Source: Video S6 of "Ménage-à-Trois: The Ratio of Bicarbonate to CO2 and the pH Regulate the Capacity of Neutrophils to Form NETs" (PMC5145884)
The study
The authors isolate neutrophils from the blood of healthy donors, culture them in media with different bicarbonate, CO2 and pH, with or without added stimuli, and examine whether they release neutrophil extracellular traps (NETs, extracellular decondensed chromatin).

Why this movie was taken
It compares two bicarbonate levels in the presence of monosodium urate (MSU) crystals. Both panels show neutrophils in RPMI medium with MSU under 5% CO2: top, 0 mM bicarbonate; bottom, 24 mM bicarbonate. The MSU dose is 300 pg per cell in the methods (the caption says 300 pg/ml). Red is Hoechst 33342, marking nuclei of cells with an intact plasma membrane; green is Sytox Green, which stains only nuclei of necrotic cells or extracellular DNA. The fluorescence is overlaid on a grey transmitted-light-like image. One image every 10 min for 240 min; the printed number is minutes after MSU addition. Scale bar 20 µm.

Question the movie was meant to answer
How do the red and green DNA signals behave over time in neutrophils with MSU, and does this differ between the two bicarbonate levels?

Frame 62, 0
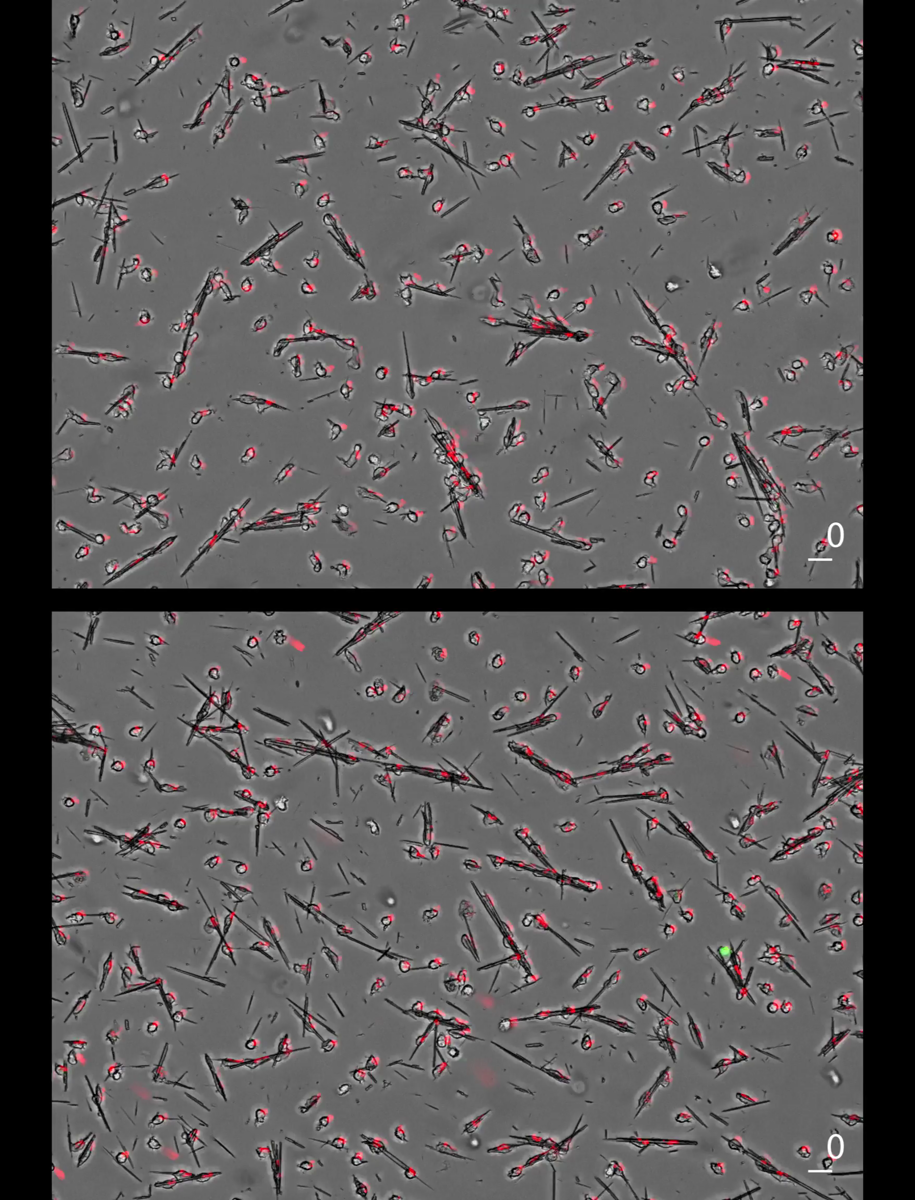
Human neutrophils, short-lived phagocytes with a lobed nucleus and granules full of proteases and myeloperoxidase, are meeting needle-shaped monosodium urate crystals, the trigger of gout. Neutrophils normally engulf such particles, but many of these needles are longer than the cell, so uptake may stay incomplete. In other studies, MSU contact provokes oxidant production, granule release and sometimes lytic death with chromatin decondensation, giving NETs.

The experiment asks whether bicarbonate alters that response. The caption gives 24 mM for the bicarbonate medium, but the movie's own title card says 48 mM, so I call the two media simply with and without bicarbonate. At 5% CO2, 24 mM should hold the medium near pH 7.4 and 48 mM nearer 7.7, whereas without bicarbonate it probably turns acidic, so bicarbonate and pH may act together. Hoechst reports nuclei behind an intact membrane; Sytox Green reports DNA that has become accessible through membrane rupture or release. Sytox alone cannot separate necrosis from NETs; spread-out DNA would favour NETs.

At time zero both populations are almost entirely intact: compact Hoechst-stained nuclei fill both panels, and a single Sytox-positive body, with bicarbonate, is probably a cell already dead. Many neutrophils already lie against needles or in crystal clusters, while others remain round and free. No spread extracellular DNA is visible, so the two conditions start out alike. The nuclei's shared sideways offset is probably channel misregistration, not polarity.

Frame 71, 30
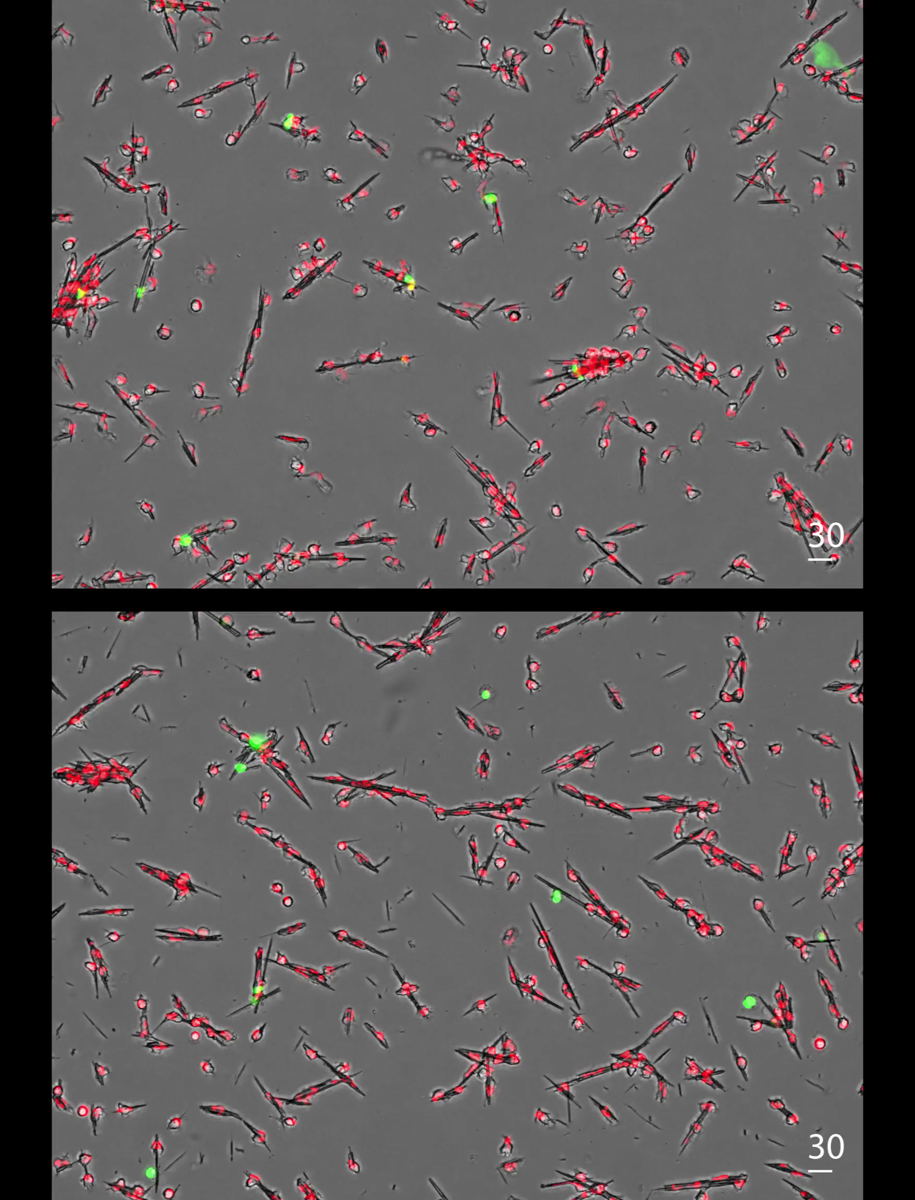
Neutrophils in both media are collecting the crystals, most completely without bicarbonate. There nearly all the loose needles seen at time zero have gone from the open spaces, largely within ten minutes, whereas with bicarbonate only about half have gone and many still lie free at 30 minutes. The cells now lie along needles or crowd into dense cell-crystal clumps. This probably combines uptake with crawling and adhesion; in other settings neutrophils recruit one another with leukotriene B4, which could help build the clumps, though settling could contribute too. Brighter Hoechst probably reflects continued dye loading.

A small minority has lost membrane integrity. A few Sytox-positive bodies were present at 10 and 20 minutes, and by 30 minutes each condition has eight or nine, mostly beside crystals, which suggests local crystal damage. Most are compact, as expected of simple necrosis. One without bicarbonate, lobed at 10 minutes, has become a broader, fainter cloud, consistent with loosening chromatin, although defocus could mimic this. Bicarbonate makes no clear difference to these early deaths, so they probably do not depend on it.

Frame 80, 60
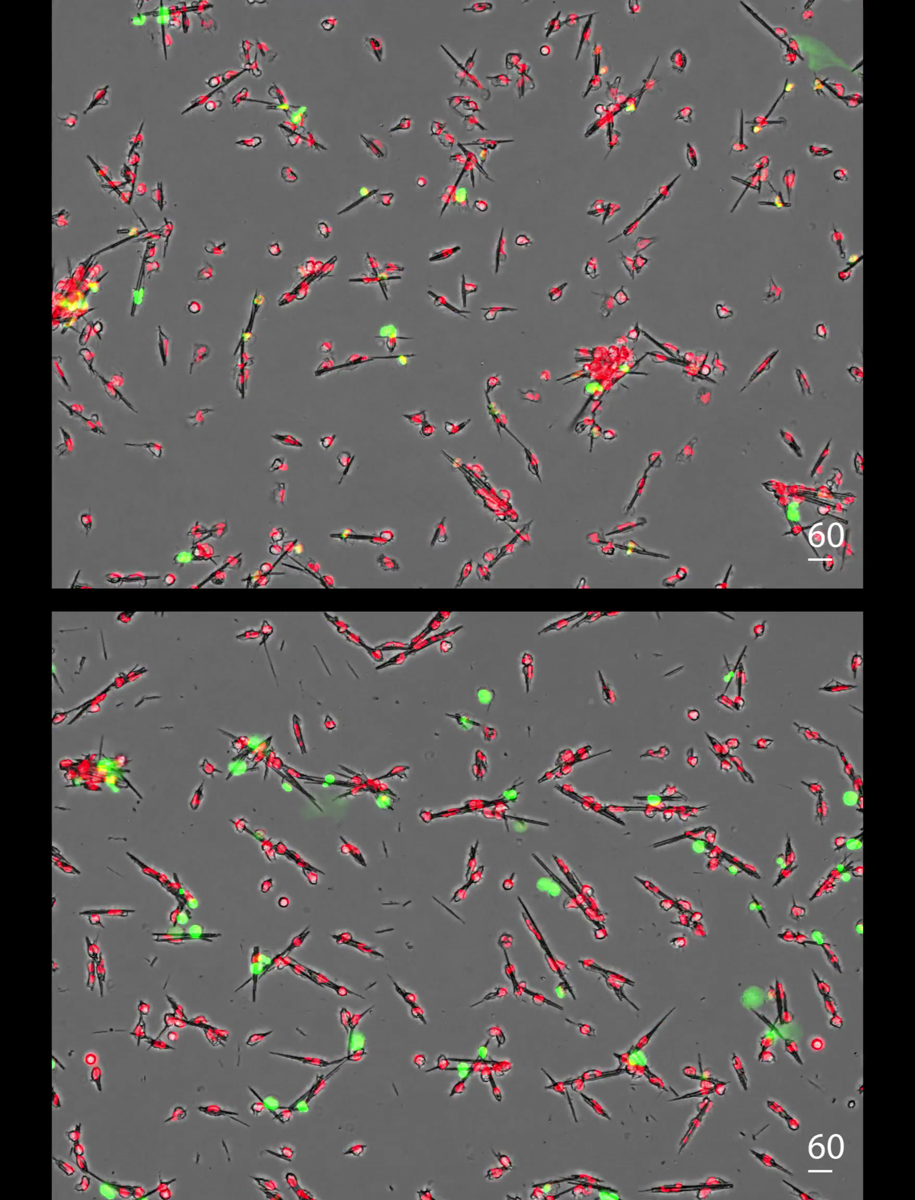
Bicarbonate now appears to separate the two populations, less by how many neutrophils lose membrane integrity than by what their chromatin looks like when they do. From 40 minutes deaths rise in both media, and by 60 minutes about 40 bodies are Sytox-positive without bicarbonate and just under 50 with it, nearly all on crystals. With bicarbonate almost all have lost visible Hoechst, many have become smooth, swollen globes, and the typical body is about 11 µm wide; one free body enlarges between 30 and 60 minutes. Rounding and swelling suggest chromatin decondensation, an expected step towards NETs, although necrotic swelling could look similar.

Without bicarbonate about three-quarters of the Sytox-positive nuclei still carry both dyes and are typically only about 8 µm wide, so their membranes probably leak while the chromatin remains condensed. In other work, low pH reduces neutrophil oxidant production, histone cleavage by granule proteases and NET formation [PMC5816902], so acidity may be the restraint here, but this movie cannot test that.

Spreading is not exclusive to bicarbonate: the earlier cloud in the medium without it has drawn out into a fan along the needles, favouring released DNA over defocus. Most cells in both media remain intact, and crystal contact alone has not yet killed them.

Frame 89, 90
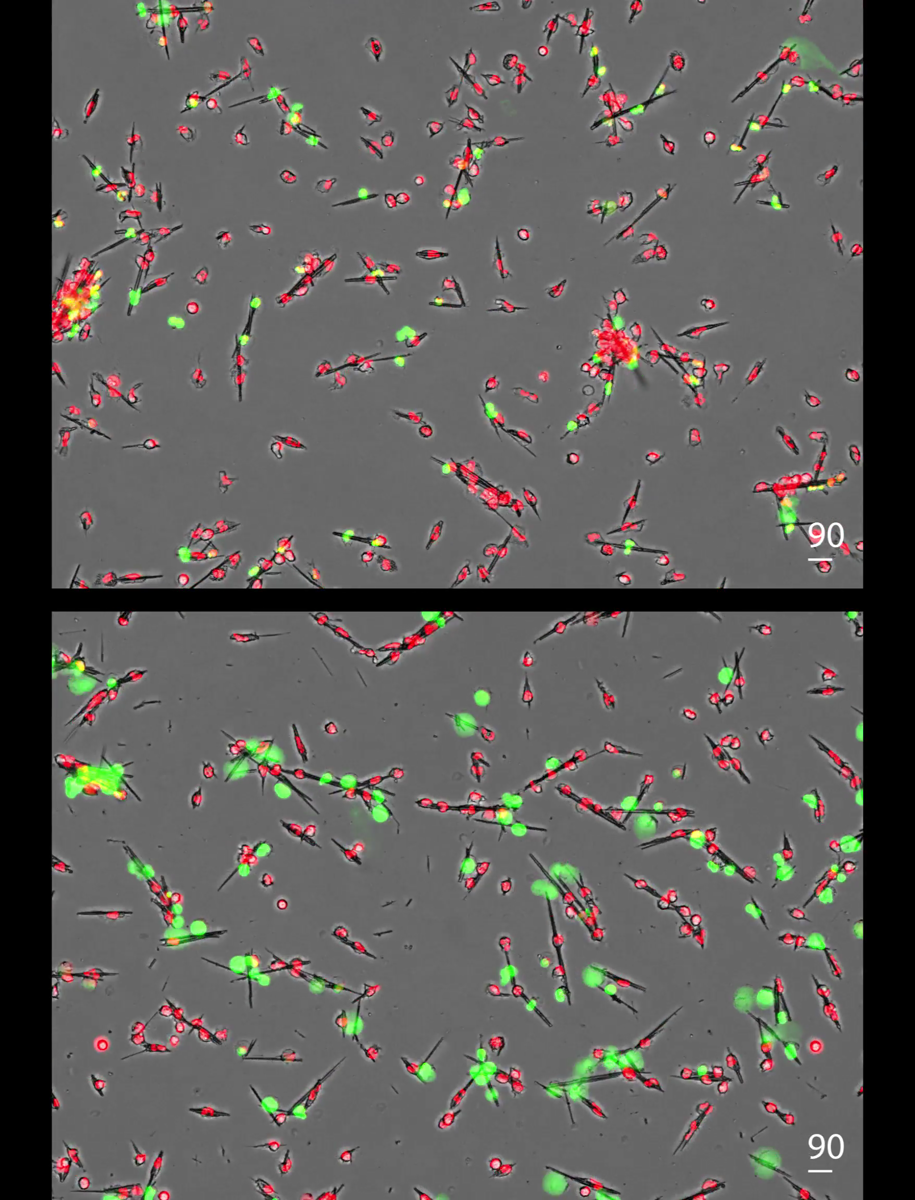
Neutrophils with bicarbonate keep dying on the crystals, now clearly faster than those without it, and the nuclei of dead cells keep swelling. Between 60 and 90 minutes Sytox-positive bodies rise from just under 50 to about 90 with bicarbonate, but only from about 40 to 70 without. A nucleus beside one needle grows from a small Sytox-positive spot about 8 µm wide into a pale globe of about 16 µm within 20 minutes, and globes on several crystal clusters merge into patches. Widening and paling DNA favours chromatin decondensation over simple necrosis, though no long threads are visible. One dense clump turns from mostly Hoechst-stained to mostly Sytox-positive, perhaps because dying cells release proteases or oxidants onto neighbours, or because all met crystals together. Intact cells still rearrange needles, and most crystal-free cells survive.

Without bicarbonate, most Sytox-positive nuclei stay small, about 9 µm against 13 µm, and the large clumps stay mainly intact. Several nuclei carrying both dyes at 60 minutes now show mainly Sytox, so double staining was often a passing stage, probably as Sytox displaces or quenches Hoechst. Limited swelling is therefore the better distinction. The older DNA fan persists.

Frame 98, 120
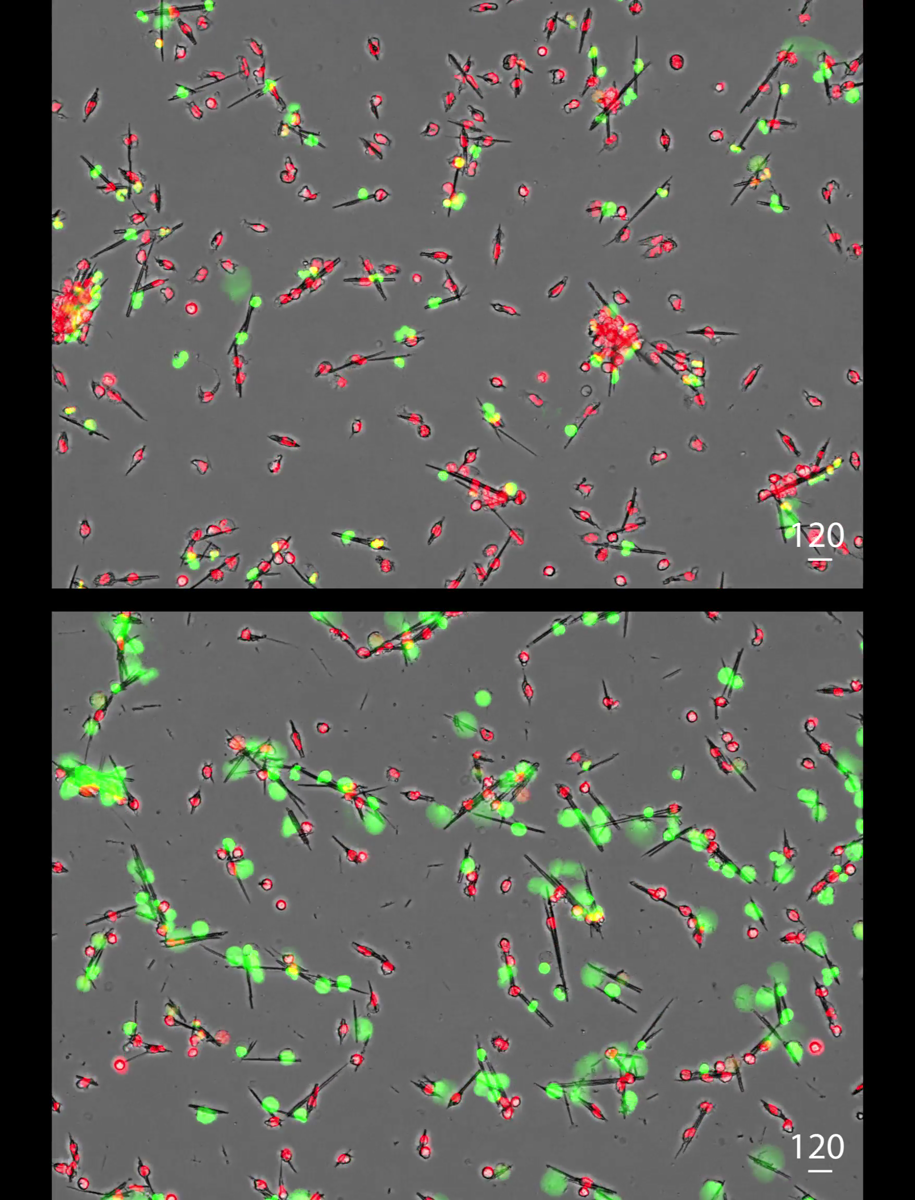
Neutrophils with bicarbonate keep losing membrane integrity on the crystals, and in some of them the chromatin now visibly loosens before or just as the membrane fails. Around 110 minutes a few crystal-bound cells hold Hoechst-stained DNA that has lost its compact outline and spread across much of the cell; by 120 minutes the same wide, pale patch is taking up Sytox. This is the order expected of NET formation, in which swelling chromatin fills the cell before the membrane ruptures [PMC6138659], rather than of a nucleus swelling only after simple rupture. Older globes, including a free one, barely change in size. Many are about 15 µm wide, as wide as a whole neutrophil or wider, so the DNA has probably loosened to fill the cell's remains and stayed held together rather than dispersing. Living cells meanwhile draw two crystal-laden rows into one tight bundle, where several nuclei then turn Sytox-positive. Cells without crystals mostly survive, keeping crystal contact the likeliest trigger.

Without bicarbonate, death also continues, but most new Sytox-positive nuclei are still small and the large clumps stay largely Hoechst-stained. One wide, faint cloud appears in the last ten minutes beside a needle whose compact dead nucleus persists; it may be DNA from another cell, or a defocused dead one. Bicarbonate therefore still appears to promote both death and swelling.

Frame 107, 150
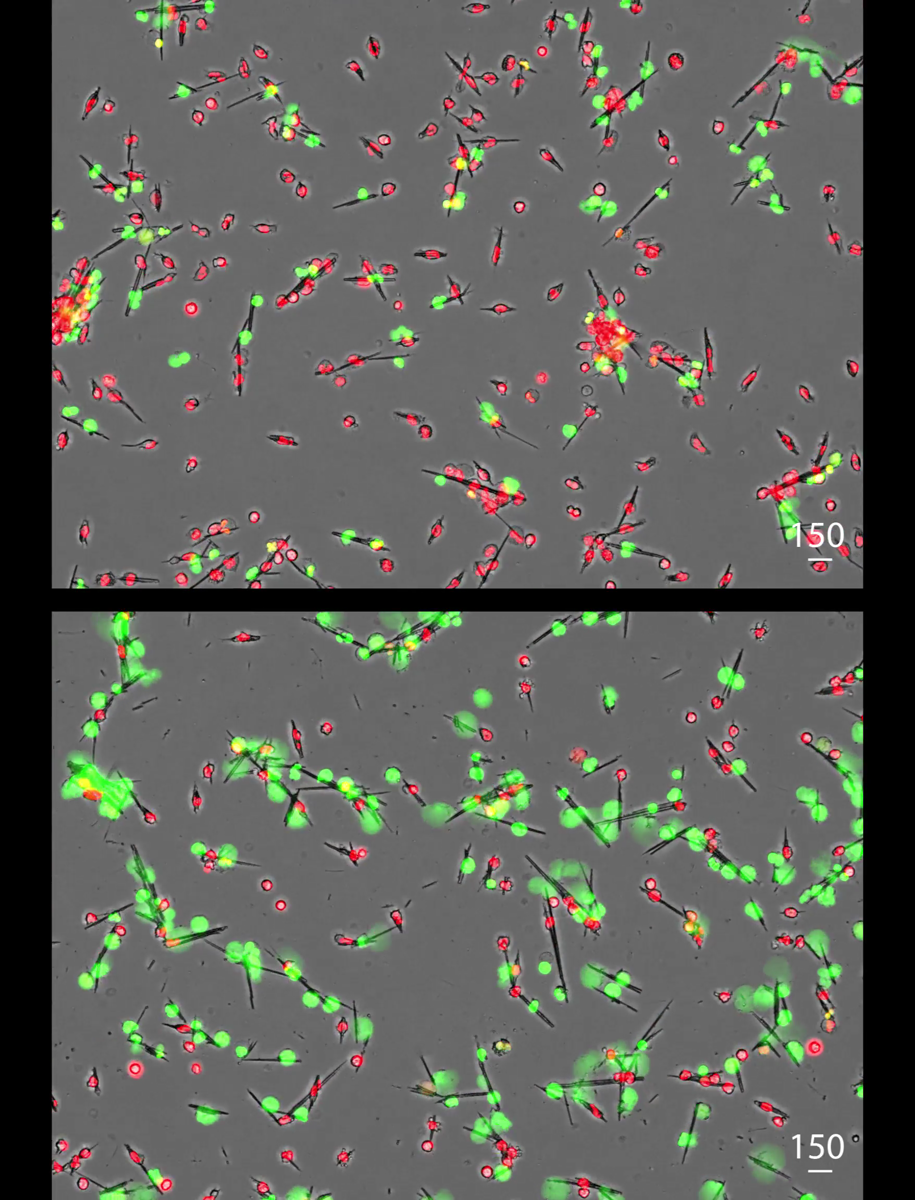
Neutrophils with bicarbonate are still dying, and single cells show chromatin loosening together with, or ahead of, membrane failure. One round cell with no visible needle has a compact nucleus at 120 minutes; by 130 the cell is granular and its DNA already lies spread through it, faintly stained by both dyes, and by 150 it is a smooth Sytox-positive globe. Breakdown of its contents, loosening and leakage thus fall within one ten-minute step, and swelling then continues; swallowed crystals could be its trigger. Another cell at 150 is filled edge to edge by Hoechst-stained DNA yet still largely excludes Sytox, so its chromatin has loosened first. A third has just turned granular and weakly Sytox-positive. On one needle, a new Sytox-positive body with a faint smear appears between two intact cells as they separate, perhaps DNA stretched by their movement. Older globes mostly hold their size.

Without bicarbonate, new death is sparse, and the large clumps stay mostly Hoechst-stained. Nuclei already dead keep widening slowly, to about 11 µm against 15 µm, and one cell also spreads its Hoechst-stained DNA before becoming a globe, so low bicarbonate slows and limits loosening without abolishing it. The wide cloud noted at 120 had gone by 130, when a similar cloud lay over a different empty area and was itself gone ten minutes later, so it was probably drifting, out-of-focus dead material rather than local DNA release.

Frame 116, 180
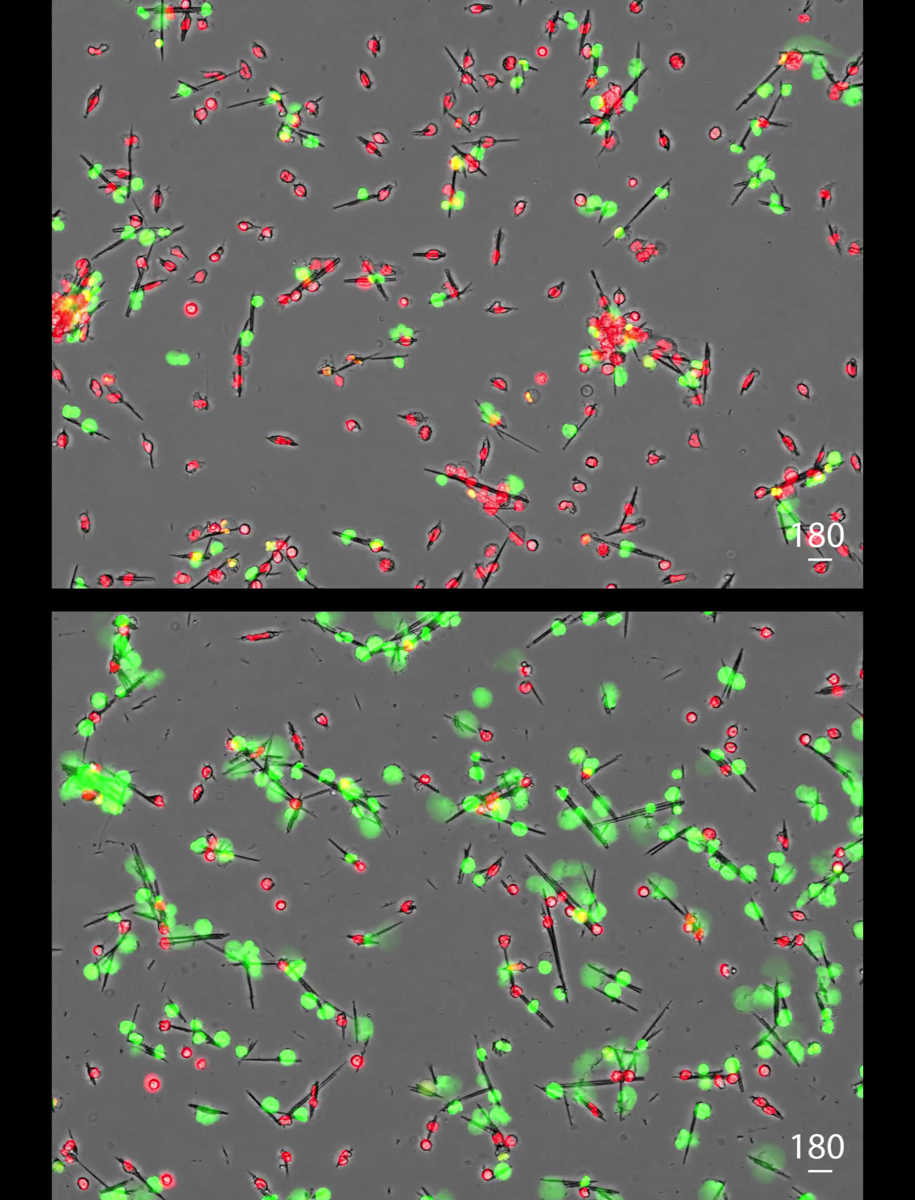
Neutrophils with bicarbonate continue to die, but more slowly because much of the crystal-bound population is already dead; roughly two-thirds of all nuclei in the field are now Sytox-positive. The cell whose Hoechst-stained DNA filled it at 150 minutes carries both dyes by 160 and is a Sytox-positive globe of nearly the same width by 180. Here the chromatin clearly loosened before the membrane became leaky, as in NET formation. On a short needle, one of two neighbours becomes Sytox-positive within about 20 minutes while the other stays intact, so death does not automatically spread by contact. The granular cell that was weakly Sytox-positive at 150 is now strongly positive but still compact, so swelling is not inevitable. The DNA smear persisted while one flanking cell was away from the needle and has since lengthened, weakening my suggestion that their separation stretched it; crystal attachment may hold it.

Without bicarbonate, only about a third of nuclei are Sytox-positive. Several new deaths leave small nuclei carrying both dyes, including along one needle, so there the membrane seems to fail around chromatin that is still condensed. The large clumps remain mainly Hoechst-stained, and the bicarbonate difference persists.

